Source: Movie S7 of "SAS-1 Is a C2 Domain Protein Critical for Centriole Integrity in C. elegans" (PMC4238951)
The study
The authors study sas-1, a gene found in a screen for parental-effect embryonic lethal mutations. They use mutants, crosses and RNAi to ask what the copies supplied by sperm and by egg do for centrioles and spindles in the first cell cycles.

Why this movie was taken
The mutant alleles are not complete nulls, so the authors also used RNAi feeding, with embryos of later generations analysed, to try to deplete both the paternal and maternal supply. This is one sas-1(RNAi) embryo. It is filmed by time-lapse DIC (transmitted light, no fluorescent marker), so grey levels show relief and texture, not a labelled protein. Single panel; recording starts at pronuclear migration. One frame every 5 s, 496 frames, about 41 min; the clock at lower right gives h:min:s from the start of the movie, followed by the frame number. No scale bar; embryos are about 50 µm long.

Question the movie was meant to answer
How do pronuclear movements, spindle assembly and cell division proceed in an embryo from sas-1(RNAi) animals?

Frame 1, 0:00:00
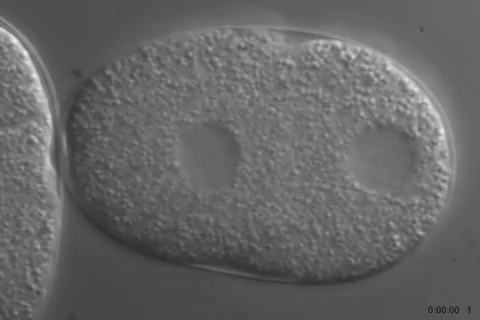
This is a one-cell C. elegans embryo, and the experiment asks whether it can build a working spindle when the sperm and egg supplies of SAS-1 are both reduced. Normally the egg has no centrioles, and the sperm brings in a pair. These separate and recruit pericentriolar material to form two centrosomes beside the male pronucleus. Their microtubules let dynein draw the female pronucleus toward the male, then become the two poles of the first spindle. Each centriole also seeds a daughter, so a loss of centrioles or a failure to duplicate them may show only in a later cell cycle.

The embryo is now in prophase, before the pronuclei meet. Both pronuclei are large, smooth and free of yolk granules, so their envelopes are still excluding cytoplasm. The one close to a pole is probably paternal, making that pole the posterior; the other, well inside the opposite half, would be the maternal one already on its way. The cortex is contractile, drawn in on both flanks between the pronuclei, as in a pseudocleavage furrow. Centrioles are too small to resolve in DIC, and I cannot identify a convincing pair of asters, so centrosome function must be judged from the coming movements.

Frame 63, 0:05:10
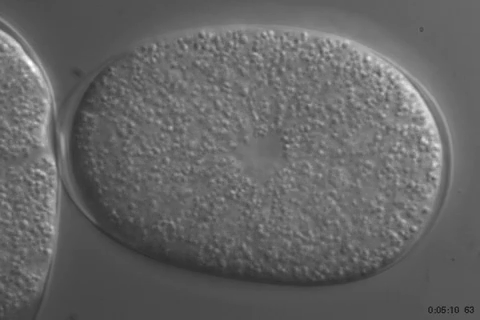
The pronuclei met and entered mitosis, but I see no clear two-pole spindle. They approached each other at similar speed, the maternal one moving about 6.5 µm toward the posterior and the paternal one about 6 µm toward the anterior, and touched slightly posterior of mid-embryo at about 1:10. The pair then drifted roughly 3 µm anteriorly by 2:00. Such directed movement points to working microtubules and dynein, so some organizing activity probably survived sas-1 RNAi; it does not tell us whether one centrosome or two supplied it.

The pseudocleavage furrow relaxed early. Both pronuclei then shrank and lost their outlines between about 3:25 and 4:20, consistent with nuclear envelope breakdown. The pair had only tilted by then, without the near-90° rotation that normally aligns two centrosomes with the long axis.

Now a single small clear zone sits at the cell centre, with rows of yolk granules radiating above and below it, as if excluded and aligned by microtubules. I cannot find paired clear poles. A monopolar or poorly organized spindle is likely, but a transverse or tilted bipolar one remains possible.

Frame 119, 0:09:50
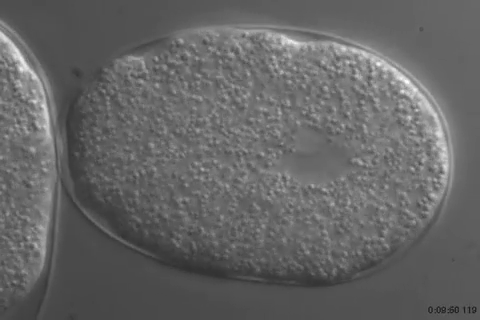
The embryo reaches the end of its first mitosis without dividing, most likely because it built a monopolar spindle. Between 5:10 and 5:55 the whole clear zone lurches about 10 µm toward the posterior, with long rows of yolk granules converging on it from the anterior. It then rocks along the long axis: back about 6-7 µm by 6:35, posterior again by 6:50, anterior by 7:05, and weakly posterior by 7:20 before settling in the posterior half. A bipolar spindle would elongate and leave one pole anterior; here one focus moves as a unit and I see no partner. In wild type, cortical GPR-1/2 and LIN-5 anchor active dynein, more of it at the posterior, and these pulls also rock the spindle poles in anaphase. A lone aster pulled from opposing cortical sites, most strongly from the posterior, would behave this way. This strengthens the monopolar reading, though a pole out of focus is not excluded.

The clear zone broadens as the swings die down, and the granule rows fade, consistent with shrinking astral microtubules. Shallow cortical folds appear by about 9:00 and deepen slightly by 9:50, so actomyosin is contracting, but no furrow crosses the cell. All the chromatin is probably still in one cell; the irregular clear area may be reforming nuclei, but no definite envelope is visible.

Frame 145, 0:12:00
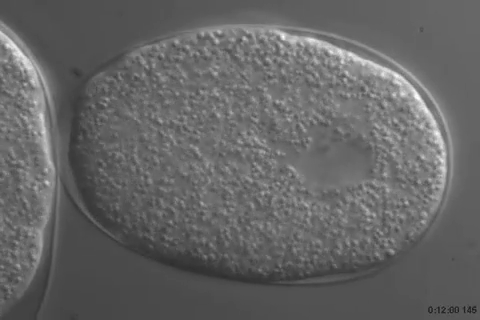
The embryo attempts cytokinesis and fails, so it remains one cell with all its chromatin probably in a single compartment. The earlier folds resolve into two opposed indentations at about 60% of the length from the anterior, over the anterior part of the clear zone. They deepen from about 10:35 to 11:15, then largely relax by 11:40. Opposed ingression at one level suggests a partial actomyosin ring. In wild-type embryos, asters position the furrow and an anaphase midzone reinforces it through centralspindlin; without an organized midzone the furrow would probably stall and regress, as here. The attempt comes 5-6 minutes after envelope breakdown, against about 2 minutes in the study's wild-type embryo. A spindle checkpoint delay could explain this, since a single pole leaves kinetochores unattached (as in zyg-1(RNAi) two-cell embryos, PMC13104992).

Meanwhile the embryo begins to rebuild nuclei. From about 10:00 to 10:20 a smooth, round body about 4 µm across sits on one flank of the clear zone, probably a small nucleus refilling around part of the chromatin. The whole zone then enlarges in the posterior half by about 11:00, consistent with chromatin decondensing. The small outline blurs into it and from 11:40 granules intrude on the edge, so I cannot count nuclei. The next cycle should test whether any remaining centriole duplicated or separated to give two poles.

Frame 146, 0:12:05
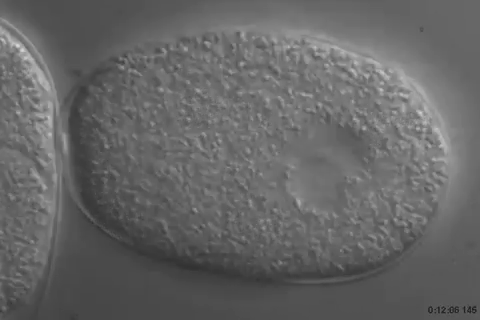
The cell probably did not change state in these five seconds; it remains a single undivided cell in early interphase after its failed division. Granule texture and eggshell edges change at once in this embryo and its neighbour, so most of the difference is a new focal plane, and the apparent shift in cell outline should not be read as cortical contraction.

The new optical section is still useful. The yolk-free region in the posterior half persists at this depth and looks larger and uneven, with an upper and a lower part and granules notching its posterior side. It is therefore a volume of excluded cytoplasm rather than a thin patch, as expected if nuclei are refilling around chromatin that was never separated. The two parts could be adjoining nuclei, one lobed nucleus, or a nucleus beside centrosomal cytoplasm; without a smooth envelope I cannot choose. No second clear area appears in the anterior, which fits chromatin staying together, although other depths remain unseen.

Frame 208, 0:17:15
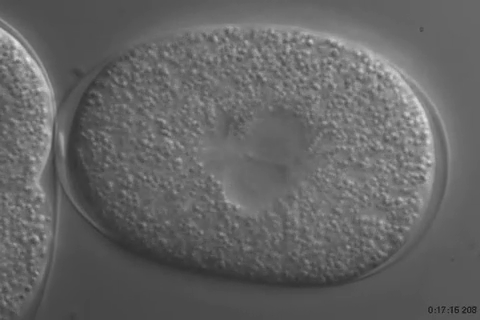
The embryo re-enters the cell cycle as one undivided cell, rebuilding its nuclei and then centring them. At least two large nuclei fill the yolk-free region, with a smooth curved border between them from about 12:20, answering the earlier uncertainty. Chromosomes scattered on a monopolar spindle could reform separate nuclei, as could maternal and paternal sets that never mixed. Bipolar segregation without cytokinesis could also leave two, so nuclear number alone does not settle spindle shape.

The nuclei stay posterior until about 15:00, then move together with their surrounding clear cytoplasm, roughly 6-8 µm, to near mid-cell by 16:35. A clear zone leads on their anterior side, probably centrosomal cytoplasm with dynein pulling on its microtubules. Granules also align toward the posterior from the opposite side, from about 15:45 and still at 17:15. That could mark a second aster, and so a duplicated centriole, or simply the wake of the migration; its persistence after the nuclei stop favours an aster somewhat. Nuclear borders are softening, though a line between them persists, consistent with prophase. The cell surface has meanwhile withdrawn from the posterior eggshell, probably through cortical tension.

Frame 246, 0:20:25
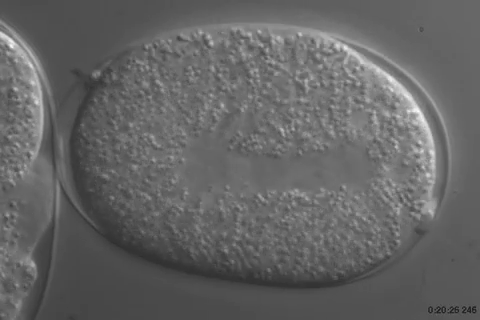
The embryo now most likely assembles a bipolar spindle in its second mitosis, the opposite of its probable monopolar first mitosis. The nuclear borders fade between about 17:45 and 18:50, consistent with envelope breakdown. The yolk-free cytoplasm then extends along the long axis, from roughly 19 µm at 19:20 to about 24 µm at 20:25 by my estimate, as if astral pulling and spindle elongation were separating two poles. That shape and timing suggest anaphase, although I cannot see chromosomes.

The posterior granule alignment at 17:15 is therefore probably an early second aster. The simplest source is one surviving centriole that made a daughter in the first cycle. Where zyg-1 mutant sperm bring a single centriole, it and its daughter stay joined through the first cycle and give one pole, then separate and give two in the second (PMC10158834). Here that would mean enough SAS-1 remained for duplication, or that duplication needs little of it. Late separation of an existing pair, or a pole lacking centrioles, would look the same. The anterior end is broader with an oblique arm, but the anterior pole also broadens in the study's wild-type embryo, so this is weak evidence for an extra pole. No cleavage furrow is evident yet.

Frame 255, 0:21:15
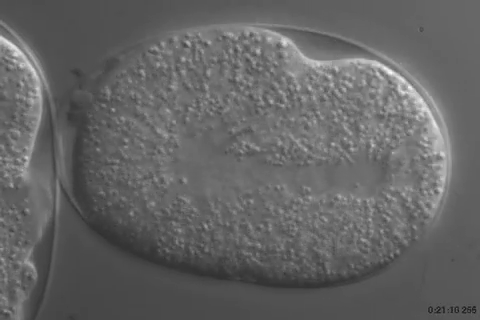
The embryo begins a second attempt at cytokinesis, this time with a cortical furrow near the middle of its probable anaphase spindle. The already flattened flank turns inward by about 20:50, then deepens quickly into a notch roughly 4 µm below the eggshell at about 60% of the cell length from the anterior, the same level as the failed furrow. Actomyosin contraction probably drives this. It starts only 2-3 minutes after envelope breakdown, much sooner than in the first mitosis and close to wild-type timing, as expected if chromosomes now attach to two poles. The opposite flank stays smooth, but one-sided ingression also occurs in wild-type zygotes, so this alone is not a defect. The posterior cell surface meanwhile refills its gap beneath the eggshell, probably as contraction pushes cytoplasm that way.

The yolk-free region lengthens from about 24 to 28 µm and narrows centrally, while granule rows now radiate from its posterior end. This strengthens the case for a posterior aster and two separating poles. Because the first furrow regressed, only continued ingression will show whether this midzone can support division.

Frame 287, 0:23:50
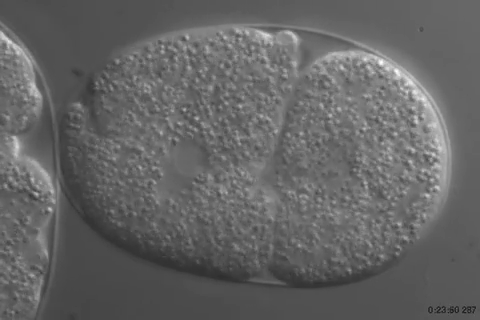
The embryo now divides into two cells, so its second mitosis achieves the cytokinesis that failed in the first. The one-sided furrow sharpens by 21:35 and reaches roughly 11 µm deep by 22:06, when the opposite flank also indents. Membrane then advances from both sides, and by 23:26 a boundary spans nearly the whole cell. It persists at 23:50, unlike the first furrow, although a blurred stretch near its middle leaves final closure uncertain.

This favours a functional midzone between two poles, strengthening the bipolar reading. The boundary lies slightly posterior of centre, leaving the anterior cell larger, so some polarity-dependent spindle positioning probably survived.

The yolk-free spindle region breaks up as the embryo exits mitosis. A smooth, round nucleus grows in the anterior cell from about 22:30, beside clear, probably centrosomal, cytoplasm. The posterior cell shows only a faint granule-poor area, so I cannot confirm its nucleus or equal chromosome segregation. The anterior surface folds and blebs near the cleft, consistent with continuing cortical contractility.

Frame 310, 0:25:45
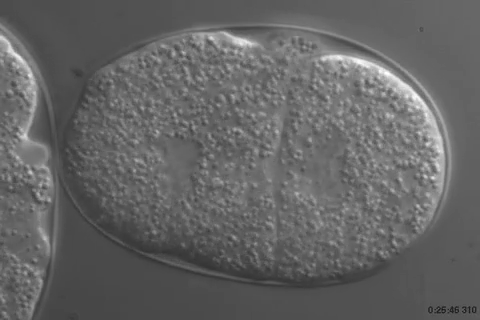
The two daughter cells now hold their division and enter interphase, so the second cytokinesis is so far more durable than the first. The boundary becomes easier to follow through the previously blurred middle and straightens. The notch on one flank closes by about 25:05, as the cells probably adhere and flatten against each other while cortical tension falls. Anterior folding flares briefly near 24:50, then subsides. Granular material fills the opposite cleft from 25:05; this could be an overlying lobe of cytoplasm or a polar body, but membrane reopening there is not excluded.

The posterior cell's granule-poor area becomes clearer, reaching roughly 6 by 9 µm by 25:45, consistent with a nucleus refilling beside centrosomal cytoplasm. The anterior nucleus loses its crisp round outline within an irregular clear zone. Since focus also shifts, this need not mean envelope breakdown, which would be early. Neither cell shows paired asters, so their centriole numbers await the next spindles.

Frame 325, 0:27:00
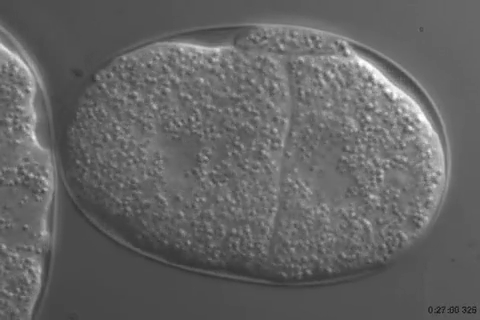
The embryo keeps its two large cells apart, but a third membrane-bounded lobe of cytoplasm is now spreading over their junction. The granular material in the cleft widens steadily from about 7 to 15 µm by my estimate. From about 26:35 a distinct border forms beneath it, meeting the division boundary in a T. Both cells' flanks flatten and draw away from the eggshell beside it, as if the lobe displaces them or their cortices contract.

Its size and yolk content make the polar body I suggested earlier unlikely, and the intact boundary below argues against the furrow reopening. It could be a lobe of either cell reaching in from another depth, or a separate cell or anucleate fragment cut off by an extra furrow. The last would fit an additional pole, but I see no nucleus in it.

Both main cells keep irregular granule-poor centres without crisp envelopes, so their nuclear number and cycle stage stay unclear.

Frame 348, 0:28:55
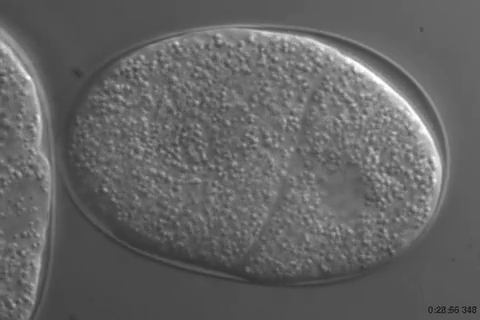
The anterior cell takes back the lobe over the junction, so the embryo still consists of two visible cells. The border between the lobe and the anterior cell is lost first, by 27:40, while the border with the posterior cell persists as a step. The lobe then rounds off, and by 28:35 both flanks form one smooth outline, with the anterior surface back against the eggshell. It was most likely a cortical protrusion of the anterior cell, which weakens my suggestion of a fragment cut off by an extra furrow. Re-fusion of an incompletely separated piece would look similar.

The cell boundary tilts meanwhile, its lobe-side end moving posteriorly and the other anteriorly, probably as the returning cytoplasm and relaxing cortices re-balance the two cells. It stays traceable, so division holds.

The posterior cell's clear area remains, about 7 µm across, probably nuclear. The anterior clear zone fades from view, perhaps leaving this focal plane, so neither cell's spindle poles can be counted yet.

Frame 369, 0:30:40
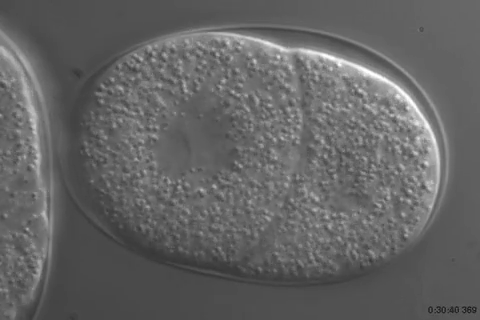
The two daughter cells stay separate, and the anterior cell still contains a large nuclear region that had probably only left the focal plane. Its clear zone returns from about 29:50 and reaches roughly 11 µm across, with a faint curved line inside. That line could be a nuclear envelope beside centrosomal cytoplasm or the border between two nuclei. Two nuclei would suggest incomplete chromosome gathering or an extra pole in the last mitosis, but I cannot choose. As this zone appears, granules cover the posterior cell's clear area, mostly after 30:05. Opposite changes in the two cells favour a focal shift, so I would not read the posterior loss as envelope breakdown.

The lobe-side end of the boundary moves back anteriorly by about 4 µm, and a shallow notch marks the junction from 29:30. The interface now bows toward the posterior cell, perhaps because the anterior cell's cortex is tenser. Neither cell shows paired asters, so their pole numbers remain open.

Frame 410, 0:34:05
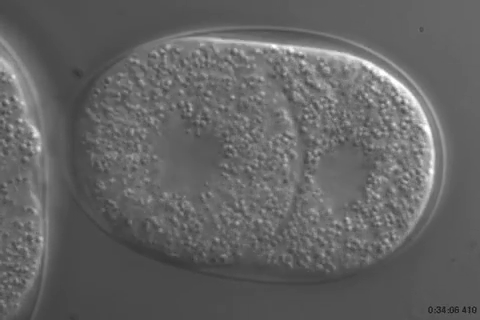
The two cells are probably entering the next mitosis, the anterior one apparently ahead, as the anterior cell (AB) leads in wild type. The curved line inside its clear zone is gone by about 31:50. The zone then stays without a smooth rim and by 34:05 is irregular, about 8 by 11 µm, consistent with envelope breakdown. That this comes roughly 13 minutes after the previous probable breakdown supports mitosis, but the zone dims between, so focal drift could hide a rim.

The posterior cell's nuclear region reappears from about 32:20, confirming that it had not been lost. It is smooth and rounded, about 8 by 9 µm, at 33:30, then more angular at 34:05, perhaps in late prophase. One large rounded region suggests a single nucleus and that both daughters inherited chromatin.

The junction notch smooths away by 34:05 and the flank flattens, probably as cortical tension redistributes. I see no convincing paired poles in either cell, so whether their centrioles duplicated remains untested.

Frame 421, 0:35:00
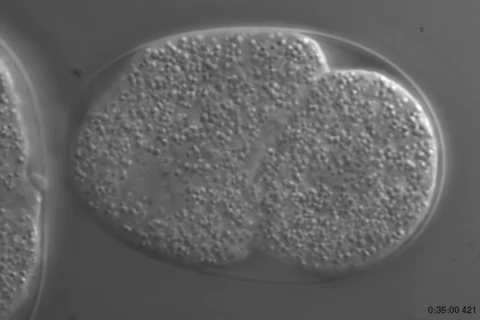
The anterior cell (AB) changes shape as it probably passes through anaphase, swinging over the rounded posterior cell (P1). Within 20 s both ends of their junction open into notches, and P1 takes on a rounded outline. The interface then swings steadily: its lobe-side end moves posteriorly about 8 µm as AB bulges over its neighbour, while the opposite end moves anteriorly by roughly 3-4 µm. In the study's wild-type embryo AB makes the same skew just before it furrows, as its spindle elongates obliquely in the narrow eggshell. Oblique elongation between two poles is therefore the likeliest cause here too, although uneven cortical contraction, as probably drove the earlier lobe, could contribute. The interface stays traceable, so division still holds.

AB's clear zone shrinks and shifts to the end opposite the bulge, where one pole of such a spindle would lie; I see no partner under the bulge. Granules cover P1's clear region by 34:25. Granule texture changes too, so a different optical section probably contributes, and I would not read that loss as envelope breakdown. Pole numbers remain unresolved.

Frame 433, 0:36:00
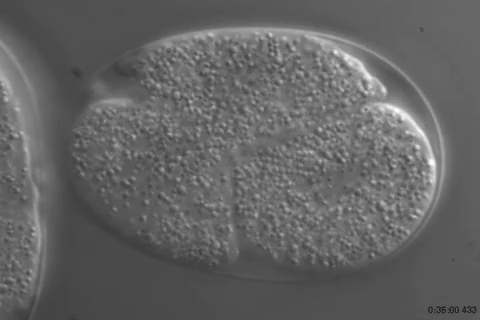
The anterior cell (AB) now begins cytokinesis while the posterior cell (P1) appears to be in mitosis, preserving the wild-type order. AB's anterior flank flattens by 35:20, then turns inward quickly. By 36:00 a furrow cuts roughly 6 µm inside the eggshell, aimed at a new kink in the AB-P1 boundary. AB is thus being split into a part over P1 and a more anterior part, although the furrow is incomplete and could still regress.

AB's bulge meanwhile slides about 8 µm further over P1, blebbing at its tip. Furrowing right after the skew strengthens its reading as anaphase elongation of an oblique bipolar spindle, and the study's wild-type embryo furrows from the same side toward the same kink. I still cannot see AB's poles.

P1's granule-poor region returns at 35:20 without a smooth rim and becomes elongated and oblique. By 36:00 granule rows align between it and the AB boundary, probably along astral microtubules. This suggests a spindle forming; wild-type P1 shows a similar oblique clear zone when its bipolar spindle elongates, but one pole or two remains undecided here.

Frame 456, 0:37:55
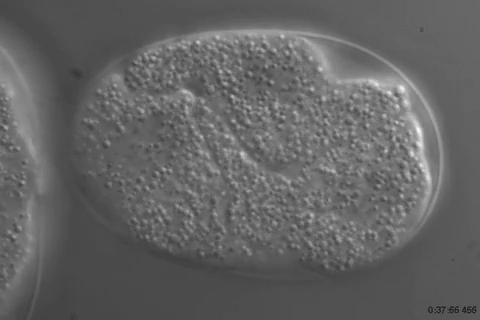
AB now completes most of its cytokinesis, giving three apparent cells. By 36:40 the anterior furrow reaches the kink in the AB-P1 boundary, and from 37:00 a continuous line separates the lobe over P1 from the more anterior part. The two surfaces then press together and the outer cleft fills, as sister cells do when they adhere. A furrow that ingresses this far and holds supports an organized AB midzone, hence probably two poles.

The cell over P1 rounds down into it by 3-4 µm, while a wedge of P1 cytoplasm, lying on P1's side of the old AB-P1 boundary, separates it from the anterior cell. The outer flank also makes a second notch, about 6 µm below the eggshell by 37:55, anterior to the old AB-P1 junction. The boundary beneath begins to turn up toward it, so it is most likely a new junction where this AB daughter meets P1, seen as the cells shift or in a slightly different section. A furrow from an extra pole or a cortical contraction would look similar. The border's outer part fades, so re-fusion or a tilted, out-of-focus membrane also remains possible.

A granule-poor area appears in the anterior cell, perhaps a reforming nucleus. P1's clear region becomes indistinct, leaving its pole number unresolved.

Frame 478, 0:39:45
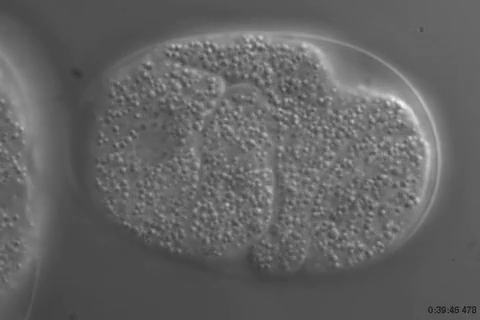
P1 now appears to divide, giving four visible domains and keeping the wild-type order of AB before P1. A cleft on the flank opposite the AB daughter deepens while that daughter's rounded tip descends toward it. The posterior border of the wedge lengthens with this, reaching the cleft by about 39:10, and so cuts the wedge off from the posterior part. The wedge then rounds up and widens to roughly 9 µm, like a separate cell, probably P1's anterior daughter (EMS). An organized P1 spindle is plausible, but I saw no poles.

The AB daughter pushes through between the wedge and the posterior cell. A clear bleb emerges at the far cleft at 39:10 and fills with yolk granules by 39:45, as when pressure drives cytoplasm through a weakened cortex. In the wild-type embryo the wedge and posterior cell stay in contact beneath it, so this descent is unusual. A faint border follows the column's posterior side from about 38:55, curving from the cleft up toward the outer notch. That notch is thus most likely where the AB daughter meets the posterior P1 daughter (P2), rather than an extra furrow. P1 joined across the column at another depth is less likely but not excluded.

The anterior cell's granule-poor area persists, probably its nucleus.

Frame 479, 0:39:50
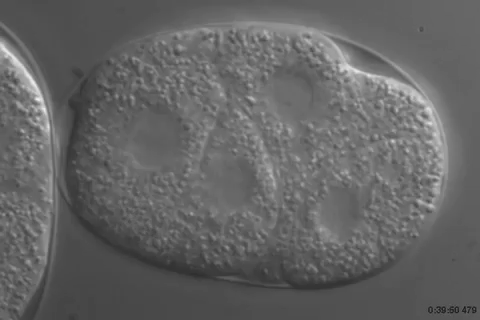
The embryo has probably reached interphase with four cells and one large nucleus each, so both AB and P1 most likely segregated their chromatin between two poles. The nuclei did not form in these 5 s: granule texture and eggshell edges change everywhere, including in the neighbouring embryo, so a deeper or shallower section reveals them.

Yolk-free nuclear areas, roughly 6-8 µm across, now lie in the anterior cell, the wedge, the AB daughter over P1 and the posterior cell. The wedge keeps a border on both sides and has its own nucleus, which strengthens its reading as a P1 daughter and weakens the idea of an undivided, invaded P1. The border between the upper AB daughter and the posterior cell remains unclear.

This suggests surviving or newly made centrioles supported later bipolar spindles despite the probable monopolar first one. A smaller clear patch, about 3 µm, in the posterior cell could be centrosomal cytoplasm or an extra nucleus, so equal segregation is not established.

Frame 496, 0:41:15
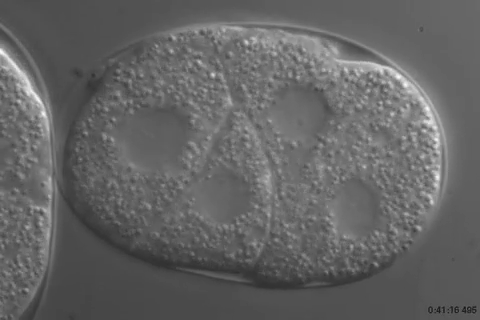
The embryo stays in interphase, and its four nuclei probably swell as they import protein and decondense their chromatin. The anterior nucleus broadens from about 7.5 to 10 µm and the one beneath the notched flank from about 6 to 8 µm, mostly gradually, though a focal shift may add to this. The wedge cell's posterior border now runs clearly to the opposite flank, supporting lasting separation there, and the outer notch becomes shallower as cortical tension probably falls.

The four-cell reading is likely but not proven. The wedge's anterior border fades beside its nucleus, and I cannot reliably follow a membrane between the upper AB daughter and the posterior nucleus. A faint border ran between those two until the focus changed at 39:50, so a tilted membrane outside this plane is likelier than failed or reversed cytokinesis, which remains possible. The small posterior clear patch persists, still either centrosomal cytoplasm or an extra nucleus.

Overall, a probable monopolar first mitosis was followed by a bipolar second one and then by asynchronous AB-like and P1-like divisions. Embryos given a single sperm centriole by zyg-1 mutant males follow this same sequence (PMC10158834). One working paternal centriole that duplicated would therefore explain this embryo well, although two that separated late would look alike. DIC cannot show which, or whether new centrioles formed.

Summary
In *C. elegans*, sperm centrioles found two centrosomes that move the pronuclei, form the spindle poles and position the furrow. Here the pronuclei met (about 1:10), so microtubules and dynein worked, but the pair barely rotated. Their envelopes broke down by about 4:20. One clear zone with radiating granules then lurched posteriorly (5:10–5:55) and rocked along the long axis until about 7:20, most likely a monopolar spindle. Paired indentations came 5–6 min after envelope breakdown, later than in wild type, and regressed (10:35–11:40), leaving one cell. A small nucleus showed from 10:00 and at least two large ones from 12:20; they centred (15:00–16:35) and broke down (17:45–18:50).

An elongating, probably bipolar spindle followed (19:20–21:15), and a furrow made two lasting cells (20:50–23:50). The anterior cell (AB) skewed and furrowed from about 35:20, as in wild type, and P1 was partitioned by about 39:10. Four large nuclei were visible by 39:50. The simplest explanation is one working paternal centriole that stayed joined to its daughter in the first mitosis and separated for the second. Embryos given one centriole by zyg-1 mutant sperm show this sequence (PMC10158834). A pair that separated late is not excluded.

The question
The movie answers it partly. Pronuclear migration and meeting are clear (0:00–1:10); rotation before envelope breakdown is nearly absent. Failure of the first division is clear (10:35–12:00), as are multiple nuclei in one cell (12:20–17:15) and a successful next division (20:50–27:00). Spindle shape is inferred from yolk exclusion and granule alignment: probably monopolar first (5:10–7:20), bipolar second (19:20–21:15). Later spindles were not resolved, and some final cell borders remain uncertain (41:15). DIC shows neither centrioles nor SAS-1 levels. One embryo cannot show how often this happens, or separate sperm from egg supply.

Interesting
1. The lone aster moved about 10 µm posteriorly (5:10–5:55), swung back 6–7 µm and rocked again before settling (to 7:20), and the later division was slightly asymmetric. Polarity and cortical pulling may survive a failed division. I am sure of the movement, less of its cause. Test: image PAR-2, tubulin and a centriole marker, with GPR-1/2 RNAi.

2. An AB daughter pushed down between the two apparent P1 daughters and blebbed at the far cleft (38:25–39:45), whereas in wild type those daughters stay in contact. Its faint border with the posterior cell could not be followed after the focus change (39:50–41:15). A tilted membrane is likeliest; failed or reversed cytokinesis is possible. Confidence is moderate. Test: membrane and histone markers in z-stacks, tracing lineage.

3. A yolk-filled lobe spread over the junction and was taken back (25:05–28:55). Excess cortical tension after abnormal mitosis could cause this; so could an incomplete extra furrow. I am sure of the lobe, unsure of its cause. Test: image membrane, myosin and spindle poles, and compare controls mounted identically.

